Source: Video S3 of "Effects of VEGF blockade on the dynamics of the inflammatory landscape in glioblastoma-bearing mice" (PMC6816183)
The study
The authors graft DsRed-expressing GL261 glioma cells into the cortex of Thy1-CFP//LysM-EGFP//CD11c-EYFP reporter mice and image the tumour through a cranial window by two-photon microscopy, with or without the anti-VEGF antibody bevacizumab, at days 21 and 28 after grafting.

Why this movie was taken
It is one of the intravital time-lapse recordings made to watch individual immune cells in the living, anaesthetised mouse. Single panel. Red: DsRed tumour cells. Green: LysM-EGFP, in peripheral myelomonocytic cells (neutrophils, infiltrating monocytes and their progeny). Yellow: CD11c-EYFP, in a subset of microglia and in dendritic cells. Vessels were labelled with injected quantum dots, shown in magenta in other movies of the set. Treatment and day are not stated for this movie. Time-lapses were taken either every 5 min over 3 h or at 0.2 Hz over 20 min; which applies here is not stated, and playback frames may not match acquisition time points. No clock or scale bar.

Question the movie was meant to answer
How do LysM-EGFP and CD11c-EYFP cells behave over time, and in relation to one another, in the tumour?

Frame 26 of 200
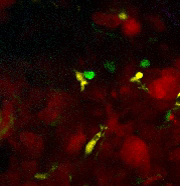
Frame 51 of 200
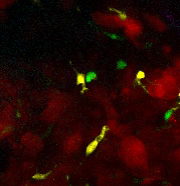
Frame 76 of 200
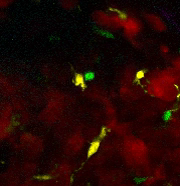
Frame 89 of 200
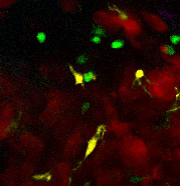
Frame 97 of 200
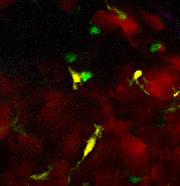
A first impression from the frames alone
Paired LysM-EGFP cell moves around its CD11c-EYFP partner without separating. Seen: the LysM-EGFP cell arrives on the tumour-cluster side of the partner (frames 12-97). It flattens over the partner's band-facing side (114-149), dims where it overlaps the arm (153-165), and protrudes on the opposite flank (171-200). The partner's body barely moves. Inference: this is a sliding adhesion that outlasts many cycles of partner protrusion. The net shift of two to three cell widths has the same direction as the crawlers in the band, but is roughly ten times slower. The cell could therefore be a strongly slowed wall crawler rather than a tissue-resident partner. These readings differ biologically: cell-cell scanning, or a perivascular CD11c cell braking an intravascular cell through the vessel wall.

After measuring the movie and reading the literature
Myeloid cell slides around its contacted CD11c partner
In one mouse brain tumour, one immune cell stayed against a branched CD11c cell for most of a recording (about 15 minutes if frames are 5 seconds apart) and moved from one side of it to the other; two other lasting contacts in the same field showed no such change of side.

The first reader's description holds for this one pair. A LysM-EGFP cell comes into view beside a branched CD11c-EYFP cell, reaches it near frame 17 and stays within 0-2 pixels of it to the end. For about 90 frames it hardly moves. Then, mostly in frames 112-177, it sends out a lobe, stretches along the partner's right arm, passes over the side facing the dark band and comes out around the upper-left arm. Corrected for drift, it goes from 9 pixels right of the partner's body to 8 pixels left of it. The dim phase is not a change of cell: it was tracked through it and is seen in the raw green channel.

The repeat test limits the claim. In the larger field of Video S1, which is the same recording, 3 of 45 LysM tracks kept a long contact; only this one changed side, the other two turned by under 20 degrees. Video S2 had none of 18. So this is one event in one animal, not a shown habit of these cells.

What is seen is position and shape. Touch, adhesion and cause are untested, as there is no depth series, wall label or blockade. Passing blood cells outline the band and a branch beside the pair. The pair lies just outside this minimum outline, but until about frame 120 the green cell was within about a cell radius of it, so a cell inside the vessel cannot be excluded. Slowness does not point to braking: other LysM cells without a CD11c neighbour are as slow, and with the scale bar of Figure S2 and 5-second frames its net speed, about 75-80 um/h, is near that reported for LysM cells in this tumour. Focus shifts somewhat during the slide, but fixed CD11c bodies moved no more than 2 pixels. I favour a cell crawling along its partner (about 65%).

The partner's arm lies across the green cell before the slide, but on and off: frames 87-92, then steadily from 103. This is order in a single event, not cause.

The paper shows this pair as Figure 7a, and the same field in Figure S2A, and reports frequent contacts without duration or sliding. The nearest earlier paper, from the same group, reports arrests and three lasting contacts in this model. What is left as new is one observed change of side during a kept contact: real, but modest.

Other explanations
1. Slowed crawler inside the vessel, held by the CD11c cell through the wall: about 15%. Needs wall position (not available). For: net direction as the band crawlers, about 8 times slower (0.13 against 1.07-1.13 px/frame); starts beside the branch outline. Against: slowness is not special to this pair (several LysM tracks with no CD11c contact are as slow, and one crawler stalls alone); the speed fits tissue cells; another LysM cell passes the partner's arm tip without a hold (track from frame 87).
2. Focus drift scanning a fixed wrapped cell, or overlap at different depths: about 15%. Needs z data (not available). For: deep vessel brightening during the slide; the spindle-shaped CD11c cell loses 13% of peak brightness. Against: from frames 100-111 to 172-182, three CD11c bodies including the partner move at most 2 px and the partner's peak is unchanged (220.6, 221.9), while green moves about 17 px relative to it; red correlation stays 0.96-0.98; the lobe forms within a few frames.
3. Replacement of the green cell in the dim phase: about 3%.
4. Engulfment: about 2%; the cell re-emerges with its full area.

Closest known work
PMC4872227 (opened), nearest: same laboratory, same reporters and tumour. EGFP+ cells move in phases of speed and arrest that 'might correspond to interactions'; CD11c somas immobile with scanning processes at D21; LysM mean 110 um/h at D28; lasting EGFP+ moDC-EYFP+ microglia interactions (n = 3). Left as new: one described change of side during a kept contact, in the passages read.
PMC6816183 (source, opened): same pair shown as a contact.
PMC5854356 (opened): neutrophil-microglia contacts of several minutes in stroke, neutrophils nearly immotile in contact, processes extended; different disease, no slide described in the passages read.
PMC7753044 (opened): neutrophil-microglia contact, engulfment, perivascular crawling in LPS brain.
PMC9672103 (opened): abluminal neutrophil crawling towards perivascular mast cells in cremaster.
PMC8485030: abstract only, patrolling monocytes.

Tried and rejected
Replacement during the dim phase: rejected. Lateral drift: rejected, 3-4 px against about 17 px relative movement. Repeated frames: none here; every-fifth repeats in S1 and S2 were removed for counts.
A general behaviour: not supported, 1 of 3 lasting contacts.
Braking by the partner: not supported, slow LysM cells occur without CD11c contact and the speed is ordinary.
Arm steadily in place before the slide: not so. It reaches 14-18 px at frames 87-92, is back to 4-6 px at 93-100 and 102, and stays out only from 103; the green cell may hide it in between. My earlier 'from about frame 89' was too strong.
Direction as evidence: weak, other LysM cells move up and right.
Automatic contact score where saturated green cells turn yellow is unreliable; a check required a 30-frame run.

